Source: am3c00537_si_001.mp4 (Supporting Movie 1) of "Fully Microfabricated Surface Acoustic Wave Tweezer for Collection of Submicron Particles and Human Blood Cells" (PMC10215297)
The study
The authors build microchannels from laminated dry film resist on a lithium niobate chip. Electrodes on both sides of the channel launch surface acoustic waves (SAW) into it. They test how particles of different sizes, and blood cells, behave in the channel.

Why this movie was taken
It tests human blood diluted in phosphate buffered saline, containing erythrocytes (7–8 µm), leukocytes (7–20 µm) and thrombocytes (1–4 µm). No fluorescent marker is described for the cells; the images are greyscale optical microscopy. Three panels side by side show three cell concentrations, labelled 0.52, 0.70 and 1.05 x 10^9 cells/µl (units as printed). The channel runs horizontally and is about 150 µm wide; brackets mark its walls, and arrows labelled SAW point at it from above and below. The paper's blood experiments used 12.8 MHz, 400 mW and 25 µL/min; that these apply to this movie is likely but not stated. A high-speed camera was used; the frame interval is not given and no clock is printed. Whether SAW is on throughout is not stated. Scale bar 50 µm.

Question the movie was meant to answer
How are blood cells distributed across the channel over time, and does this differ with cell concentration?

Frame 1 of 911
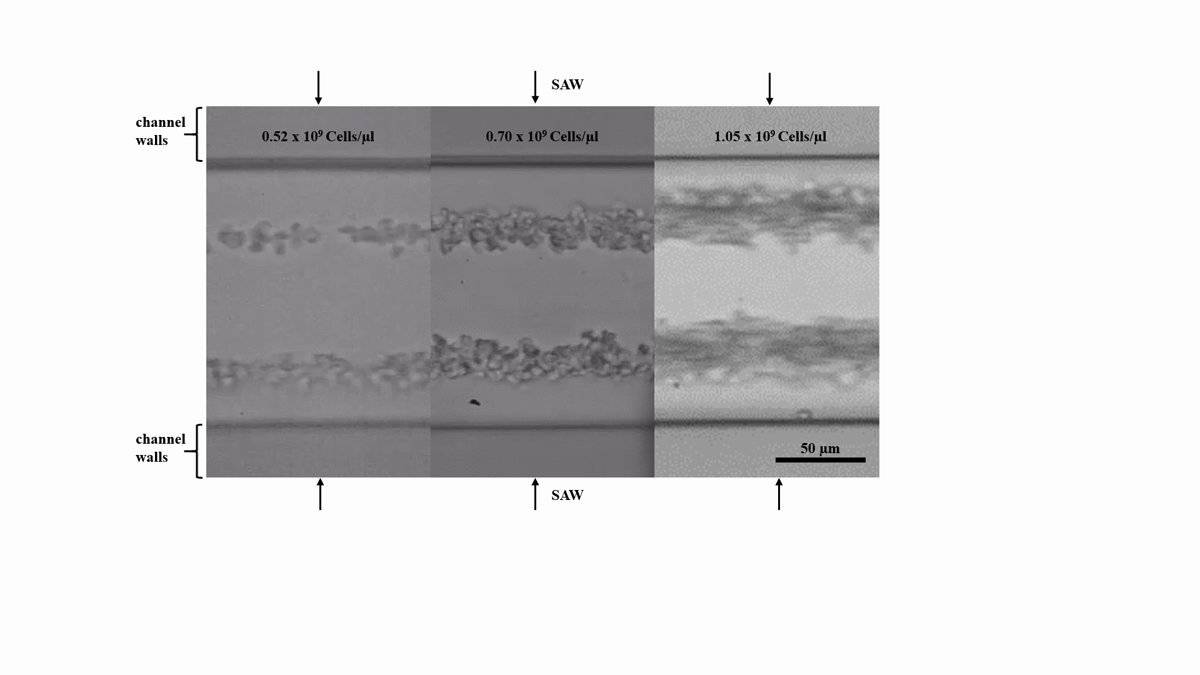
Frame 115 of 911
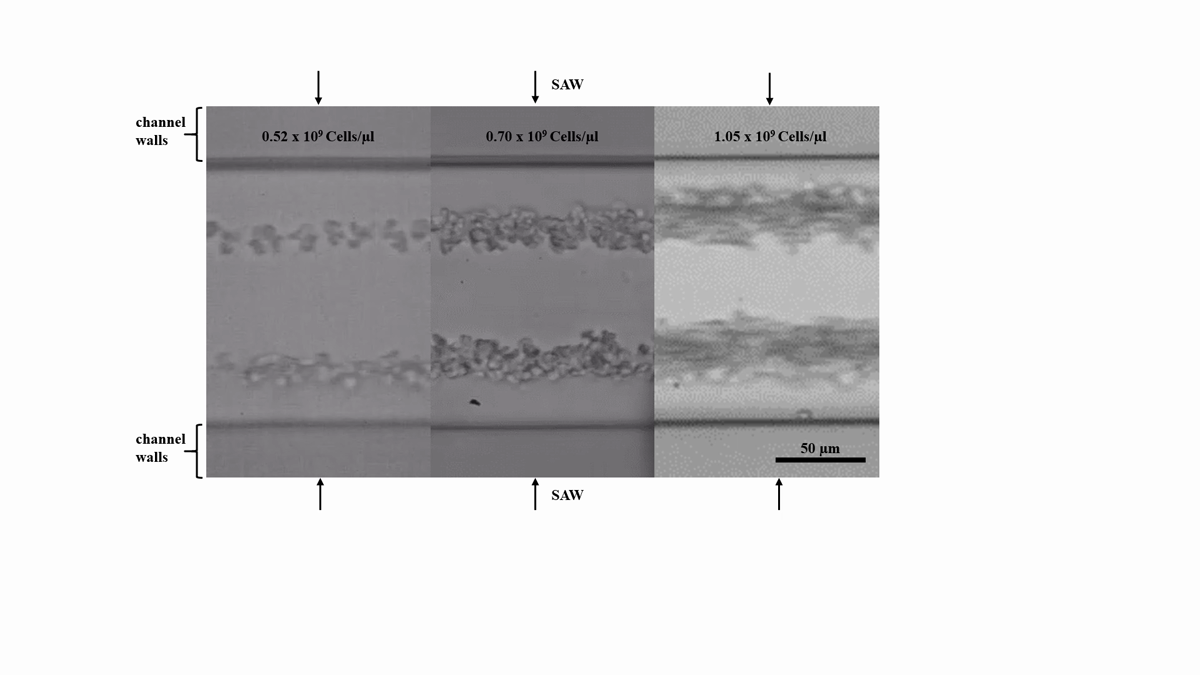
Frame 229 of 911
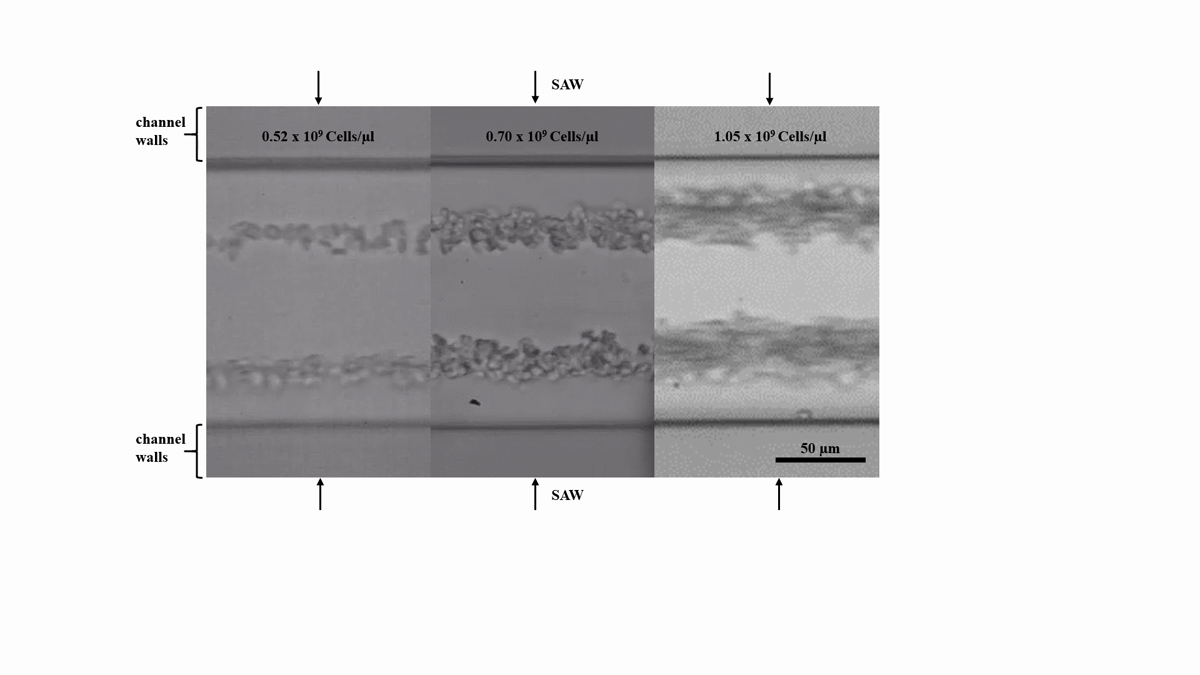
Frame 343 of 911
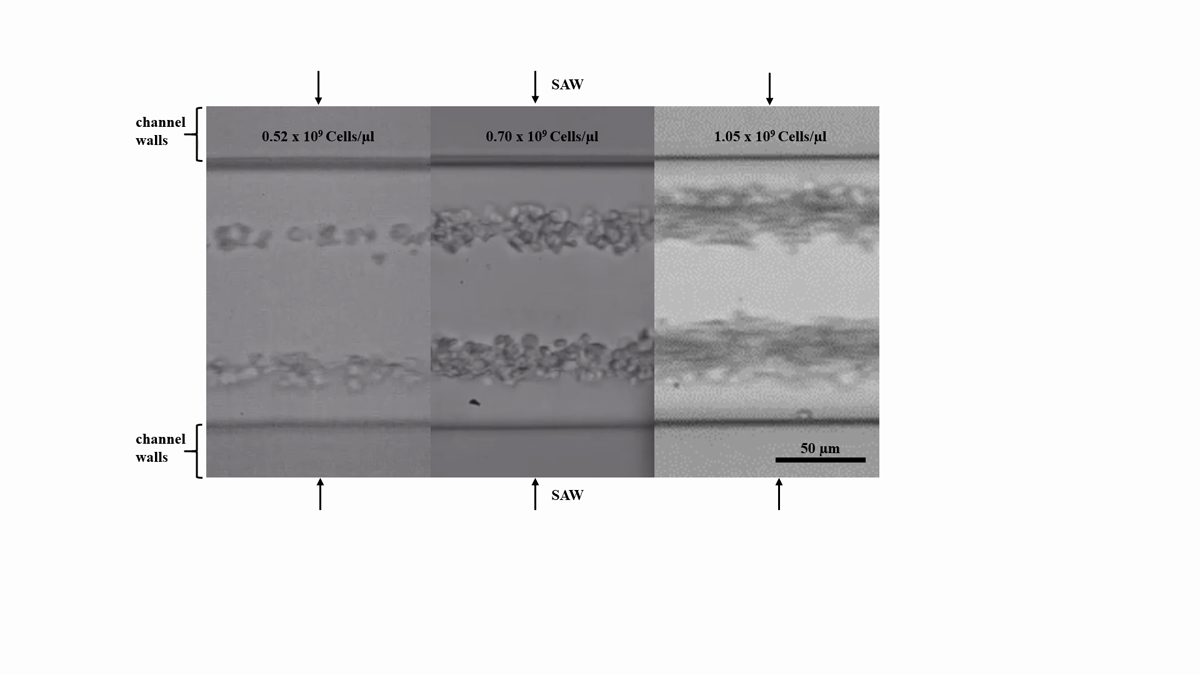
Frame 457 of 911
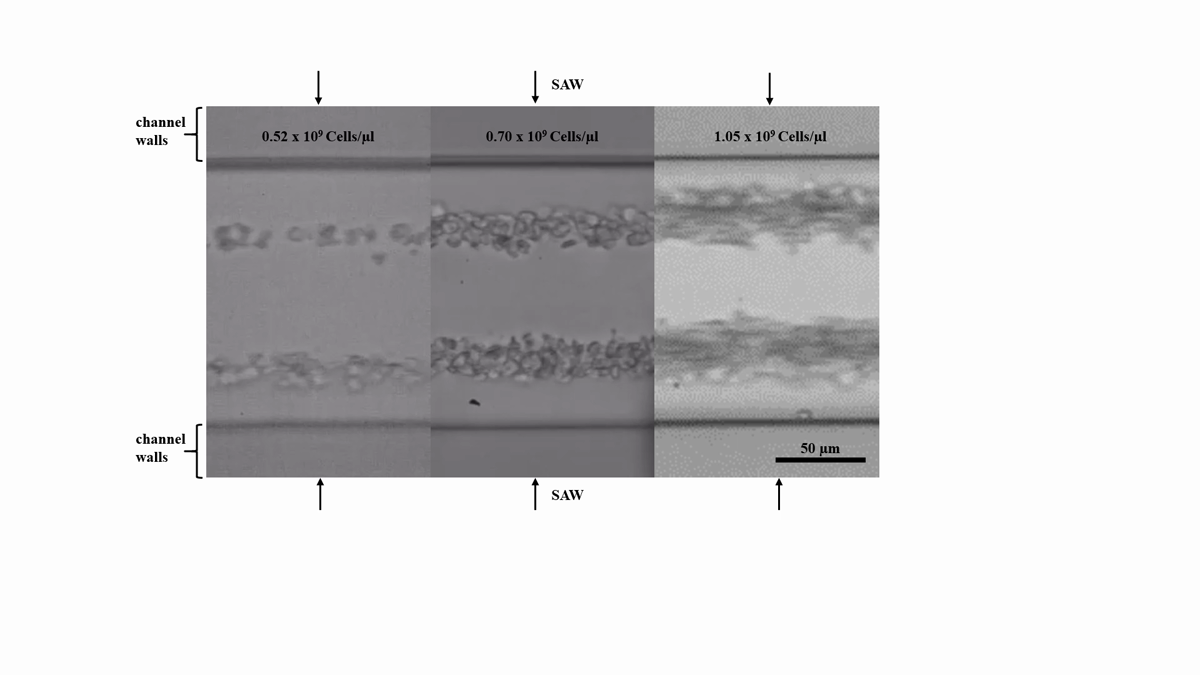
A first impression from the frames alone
Each lane holds two speed classes in reversed order, with a similar ratio in two clips despite a twofold difference in step size. At the lowest concentration, wall-side cells of the upper lane advance about 90 µm per image and central-side cells about 70 µm. At the middle concentration the values are about 43 against 30–36 µm. The ratio is roughly 1.2–1.4 in both, although lane crowding and absolute step differ strongly. Channel flow is normally faster toward mid-width, so this order is opposite to wall drag across the width. In both lanes at the middle concentration, wall-side cells also look bright and central-side cells dark, which suggests different focal heights. Inference: the trapping surface is slanted or curved in depth, so each lane is a tilted sheet of cells and not a vertical curtain. A tilted SAW field with the wave leaking into the liquid, or acoustic streaming rolls, could set this. A similar ratio across concentrations would point to the field and not to crowding. At the highest concentration the outermost cells are instead slower (50–65 µm) than the centre strays (67–82 µm), but those are different populations and not a like-for-like test.

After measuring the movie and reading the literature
Blood cells nearer mid-channel travel slower
In one clip of a channel where sound gathers blood cells into two lanes, cells on the side of each lane facing mid-channel move more slowly than cells nearer the wall, the reverse of ordinary channel flow, probably because they ride nearer the floor or roof, though height was not measured.

Two tests that would settle the cause cannot be run: there is no height information and no clip with the sound off. What follows about cause is inference.

The first reader said that wall-side cells in each acoustic lane outrun central-side cells, the reverse of normal channel flow. At the middle concentration this holds. The clip has about 100 distinct images. The upper lane moves 79 px per image on the wall side (44 µm) and 66-62 px on the central side; the lower lane mirrors it, 78 px falling to 57-54 px. Taking image pairs in which both sides could be matched, the wall side was faster in 49 of 57 (upper) and 19 of 25 (lower), with no usable random pairs. Two-image steps are about double, so the averages are real. The speeds form a gradient, not two classes, and dip slightly at the outer edge.

At the lowest concentration the claim is weak. Pooled correlation in the upper lane suggests about 160 against 128 px, but pair by pair the wall side wins only 42 of 69, against 26 of 63 for random pairs, and the lower lane shows chance (7 of 12) and a flat profile. A shared ratio is therefore not established. Brightness does not predict speed within a row. The highest concentration is too blurred.

Why would cells nearer mid-width be slow? At equal height, laminar flow is not slower there. Fifteen small stray objects near the midline of the 0.70 clip help: all are slower than the lane peak, and at almost the same lateral position their steps range from 28 to 77 px. Lateral position alone cannot set that; height can. An ideal duct profile with the fastest row at mid-height puts central-side lane cells about 12-17 µm off mid-height. But the strays are too small and too scattered to be part of one trapping sheet, so they support height as the variable and not the first reader's tilted sheet. Crowding, streaming rolls or incomplete focusing could equally put lane cells at those heights, and the weak result in the sparse lanes leaves crowding open.

The authors report lane positions and widths, not speeds, in the passages and figures examined. They simulate a nearly flat mid-height node for 150 µm and a U-shaped one for 120 µm. That SAW fields vary with height is known (PMC13028610; PMC5827645). What remains new is a reversed speed gradient in two lanes of one clip: modest, but a useful depth hint. 3D tracking with sound on and off would decide.

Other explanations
1. Streaming rolls (simulated up to 2 mm/s, Fig. S2F) carry cells or small particles to other heights. For: the strays are small and spread over many speeds at one lateral position, as carried particles would be. Against: the authors simulate radiation force dominating for large cells. About 25%.
2. Crowding: surplus cells pile up on the centre-facing side and at other heights. For: the effect is clear in the dense 0.70 lanes and weak (42 of 69) or absent (7 of 12) in the sparser 0.52 lanes. Against: the pooled upper-lane signal at 0.52. About 20%. The field and crowding readings are not separated by these data.
3. Incomplete focusing: cells near floor or roof still migrating. For: slow scattered strays. Against: split halves agree, but this shows stability in time, not along the channel; distance from the inlet is unknown. About 10%.
4. Matching artefact. Rejected for the 0.70 averages (null r at most 0.04, lag-2 doubling; strays keep constant steps over 3-8 images). Not excluded at 0.52, where random pairs match almost as often (63 against 69 pairs).
5. Packed lanes being more viscous. Wrong sign: it would make the cell-poor middle faster.
6. Asymmetric channel flow. Unlikely at 0.70 (lane peaks 79 and 78 px, mirrored). At 0.52 the lanes differ (about 164 against 194 px), so an asymmetry or a lane-height difference exists there. SAW-off flow not filmed.
7. Gravity settling. Expected negligible over roughly 0.1 s (inference; channel length assumed a few mm).

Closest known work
Nearest opened: PMC10215297 (source): same device; simulates height-dependent traps, including a U-shaped node in a narrower channel, but reports no speed or height in the passages read. PMC13028610 (opened, passages): finite-element study stating that standing SAW fields are nonuniform in height with strong near-floor streaming. Same principle; differs in having no particles and no speeds. PMC5827645 (opened, passages): travelling SAW has a strong vertical force that moves beads upward; same in that SAW sets height, differs in beads and a designed vertical separation. PMC9785487 (opened, passages): Lamb-wave channel where beads gather away from simulated nodes; no speed profile. PMC5590452: not opened, abstract only. Left as new: only the measured inverted speed gradient across both lanes of blood cells in one clip (0.70). Not found in the 9 searches made of open titles and abstracts; non-open work on 3D tracking in SAW channels could not be searched.

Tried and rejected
Two discrete speed classes: rejected at 0.70. A shared ratio in two clips: not supported. Brightness as a height marker: not supported. Template tracking at 0.52: too few matches (67 of 2214), replaced by; pair-by-pair counts there were weak. Midline strays as part of the same sheet: rejected, they are small and scattered in speed. Lane speeds at 1.05: not measurable. Scale-bar misreading (136 px) withdrawn, the bar is 89 px; the 100 µm column of a check is not used. A check failed on a syntax error and was replaced by a check.

